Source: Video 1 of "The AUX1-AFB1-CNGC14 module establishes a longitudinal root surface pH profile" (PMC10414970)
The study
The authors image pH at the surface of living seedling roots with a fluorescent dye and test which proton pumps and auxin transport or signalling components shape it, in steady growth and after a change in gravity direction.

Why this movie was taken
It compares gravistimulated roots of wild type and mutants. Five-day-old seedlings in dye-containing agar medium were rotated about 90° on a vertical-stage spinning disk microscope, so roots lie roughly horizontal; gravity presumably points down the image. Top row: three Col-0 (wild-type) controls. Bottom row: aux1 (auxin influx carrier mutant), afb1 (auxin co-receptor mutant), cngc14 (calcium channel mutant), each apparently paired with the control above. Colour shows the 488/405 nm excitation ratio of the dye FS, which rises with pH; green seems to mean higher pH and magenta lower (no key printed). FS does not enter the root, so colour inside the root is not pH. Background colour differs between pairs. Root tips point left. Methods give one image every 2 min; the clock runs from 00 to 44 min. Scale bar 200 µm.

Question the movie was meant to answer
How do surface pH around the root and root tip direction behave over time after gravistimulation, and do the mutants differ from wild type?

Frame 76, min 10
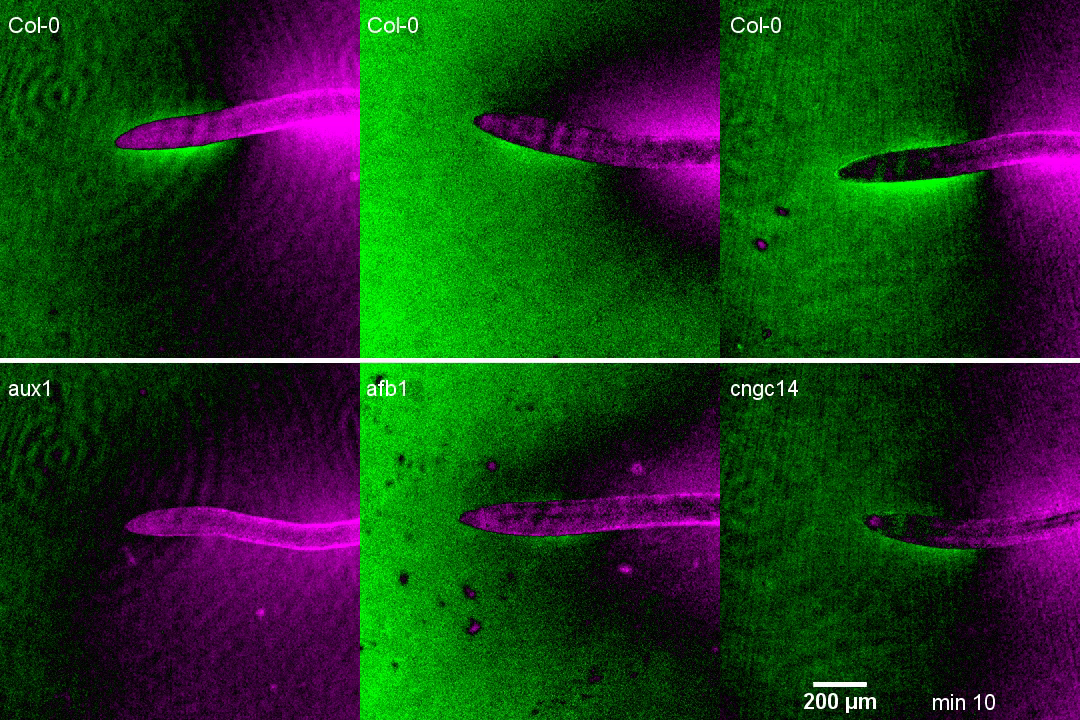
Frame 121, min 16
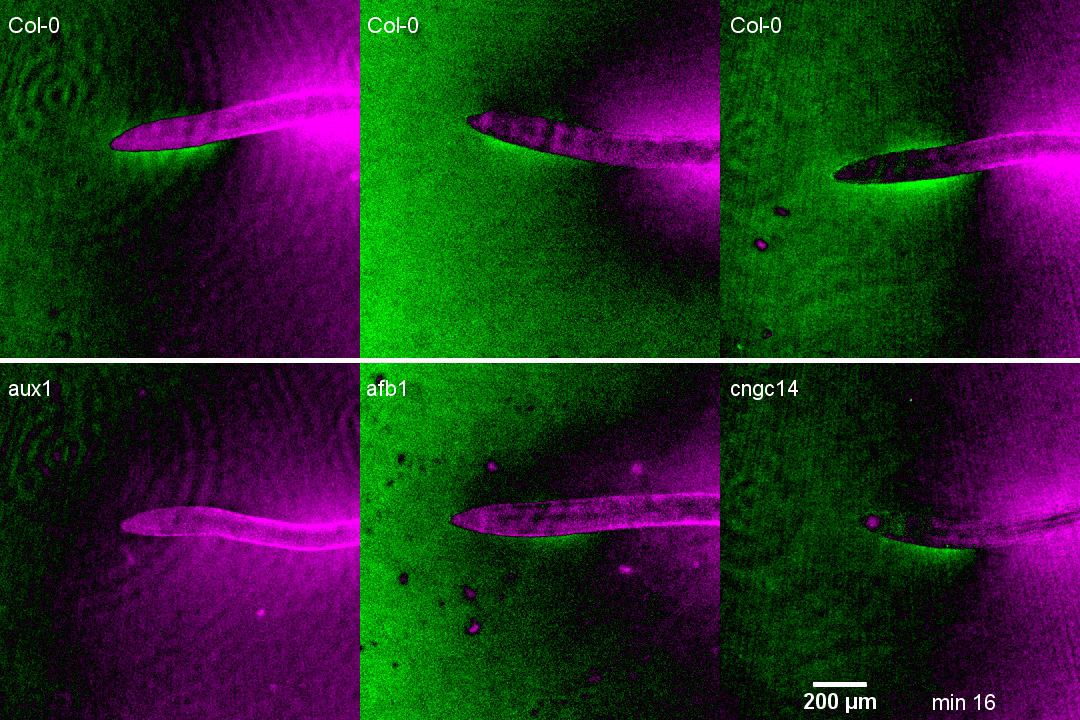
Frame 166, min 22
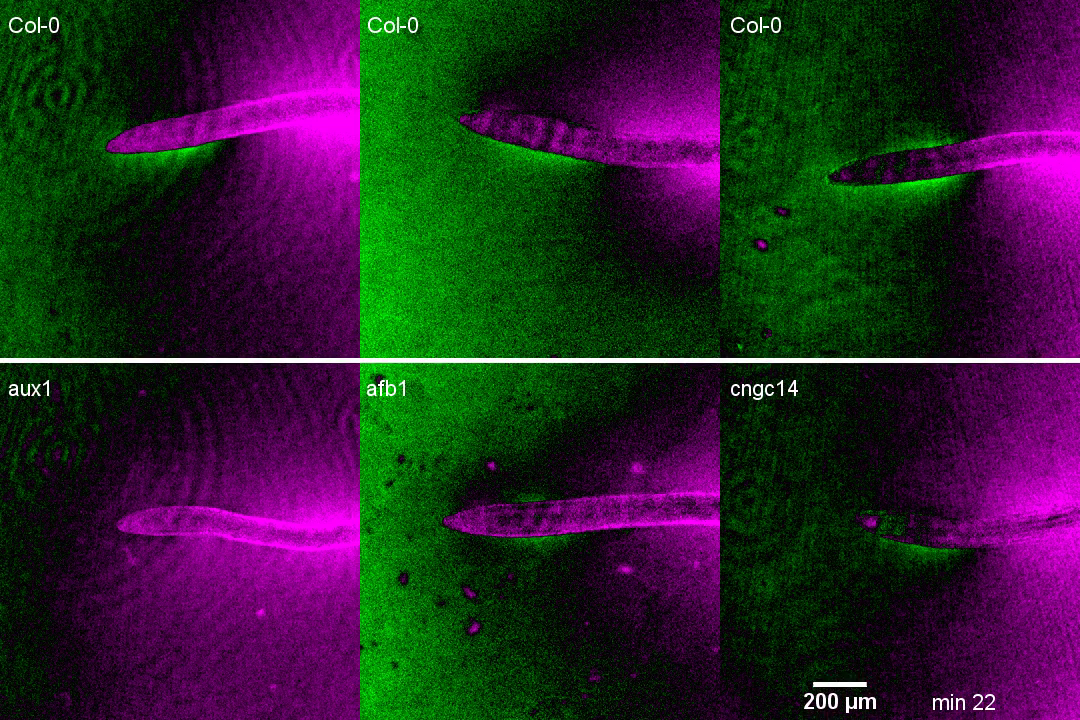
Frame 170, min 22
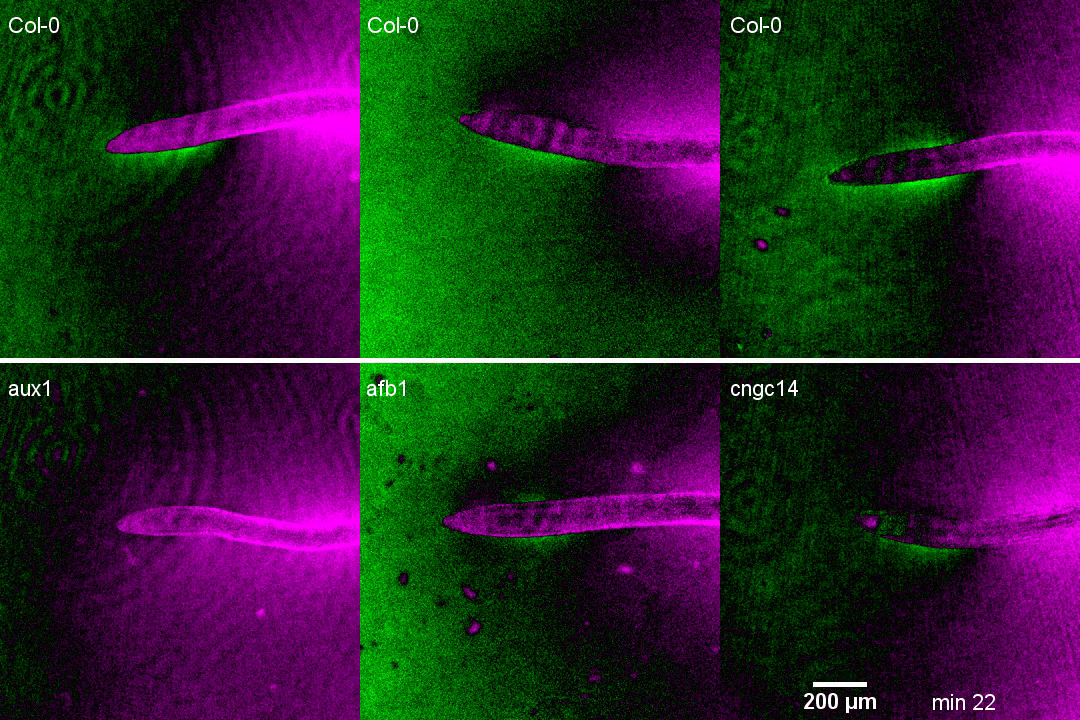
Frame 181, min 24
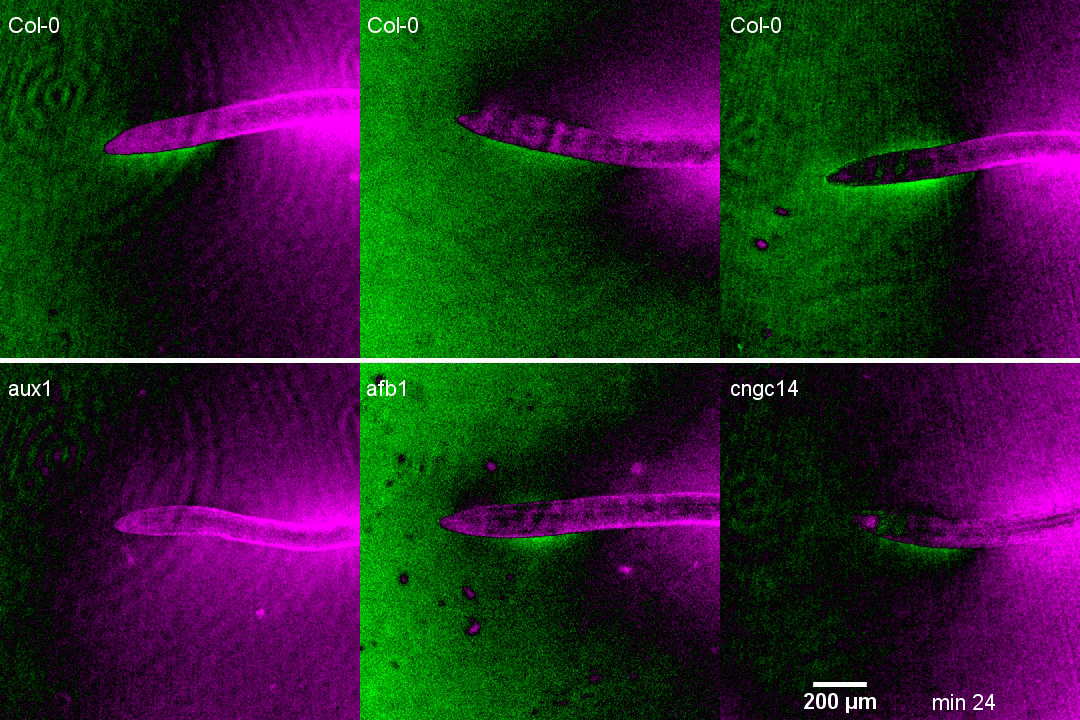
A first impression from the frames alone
Cngc14 builds a clear surface pH asymmetry but hardly bends. By about min 10 FS shows a distinct alkaline band below and almost none above, and this lasts to min 44. The tip turns only about 2-3° from its own starting angle, against roughly 8-11° in the wild-type roots. From established work, CNGC14 carries the auxin-triggered calcium signal linked to proton influx and fast growth inhibition. A persisting flank difference suggests that another route raises pH below, or that local proton export falls, without the calcium signal. It also suggests that flank pH difference alone is not sufficient for bending. Slow overall elongation (about 100 µm over the movie) could also limit bending, and this is one root.

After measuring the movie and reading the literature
Calcium-channel mutant root: uneven surface pH, little bending
After being turned on its side, the one filmed root lacking the calcium channel CNGC14 slowly became more alkaline below than above yet barely bent in 44 minutes, a pattern the source paper already plots as a group average for 11 such roots.

First, what could not be tested: there is one gravistimulated cngc14 root, no calibrated pH, no calcium signal and no flank elongation. Any causal claim about pH and bending is therefore untested here.

When a root is laid on its side, auxin moves to the lower flank, surface pH there stays high, the upper flank acidifies, and the root bends down. CNGC14 is a calcium channel in the fast branch of this response. The first reader saw a cngc14 root build a pH difference but scarcely bend.

The observation holds, for 1 of 1 root. Lower minus upper is already about 40 display units at min 0, stays there to min 6, then rises to 82 at min 10 and 119 at min 16, and is 97 at min 44. Changing how the faint upper edge is traced does not remove this. The tip turns by less than 2 degrees, against mostly 8-10 in 3 of 3 Col-0 roots. At the same 109 um of advance Col-0 had turned 3.5-7 degrees, so slow growth is not the whole reason.

Several measurements cut against a strong reading. The difference arises mainly by loss of the upper band; the lower band falls overall from 101 to 70. A far-field difference of 25-29 units appears; after subtracting it, the shootward half of the zone ends at 68, little above its starting 54, and the same correction yields 45-50 in the last aux1 image. afb1, matched for growth, turned only 1.4-3.6 degrees, close to cngc14. A vertical cngc14 root shows transient side-to-side swings.

So "another route raises pH below" is not shown in absolute terms. A slower CNGC14-independent response is plausible and is already in the paper, where cngc14 still alkalinises and slows growth with 10 nM auxin. "Asymmetry is not sufficient for bending" cannot be drawn from one pre-curved, slow root.

Most importantly, Figure 5d plots both readouts for 11 cngc14-1 roots: the ratio stays near 1.00 until about 7 min, rises to about 1.04-1.05, and the mean turn is about 2.5 degrees against 6.5 in Col-0. The text describes a shallow gradient that slowly develops and a slower gravitropic response. The movie root has an asymmetry above that mean and a bend within its wide band.

What is left is bend per unit growth at a matched pH difference, which the authors' deposited raw data could test. The finding is real but already in the source paper, so I score it low.

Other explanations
(1) Surface pH asymmetry uncoupled from bending in cngc14 beyond simple delay (about 10%). For: 1 of 1 cngc14 root turns under 2 deg where 3 of 3 Col-0 turned 3.5-7 deg at equal advance. Against: n=1; mean bending in Fig. 5d appears from about 20 min, after the pH change, so delay suffices; afb1 at equal advance (1.4-3.6 deg) nearly overlaps; surface pH may not track wall pH or local growth. Needed and not runnable here: many roots, flank elongation, calibrated pH.
(2) Acid plume, pre-curvature or focus creates the asymmetry (sole cause 5-10%; contributor likely). For: far-field difference 25-29 units; corrected shootward half gains little by the end; aux1 late corrected values reach +45-50. Against: near-surface band is visible, the min 8-16 rise survives correction (41 to 107 and 35 to 78) and edge shifts.
(3) Slow growth alone explains the missing bend (about 10%; contributor likely). For: 109 um against 149-172. Against: elongation-matched Col-0 bends. cngc14-1 usually grows slightly faster than Col-0, so this root may be atypical.
(4) Spontaneous oscillation (about 5%). For: Video 3 swings. Against: same sign throughout 44 min.
These overlap and do not sum to one.

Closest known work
Nearest: PMC10414970 (source, opened). Same mutant, assay and both readouts; reports delayed shallow gradient and weak bending. Left as new: only the elongation-matched comparison of one root.
PMC10468202 (Insight, opened): summarises CNGC14 in the alkaline domain; no gradient/bend dissociation.
PMC10264606 (review, CNGC14 passages opened): CNGC14 calcium entry contributes to H+ influx; says need for other calcium channels is elusive.
PMC11427834 (review, CNGC14 passages opened): CNGC14-mediated calcium, unknown H+ carriers, opposing TMK1-AHA2 acidification.
Shih et al. 2015 (not opened, not found in the searches): as cited by the source, delayed alkalinisation, growth inhibition and early gravitropism in cngc14.

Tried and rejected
Rejected: an absolute rise in lower-flank pH over the movie (lower signal 101 to 70). Midline angle alone was not trusted for cngc14 because its upper edge fades; lower-edge fits and four windows were added. Upper-edge tracing error was tested with a fixed-width outline and 5 px shifts and does not remove the asymmetry. Far-field subtraction weakens it late, especially shootward, and gives a spurious +45-50 in aux1 at min 44. The aux1 upper edge was mis-traced at min 44. Flank ratios from the display scale are approximate and some early Col-0 pixels are near saturation. Video 3 cannot serve as a repeat: no gravistimulus. My earlier statement that bending lags pH in every genotype was too wide; I read it only for Fig. 5d. My earlier contrast with afb1 was too strong: at matched growth afb1 turned only 1.4-3.6 deg.

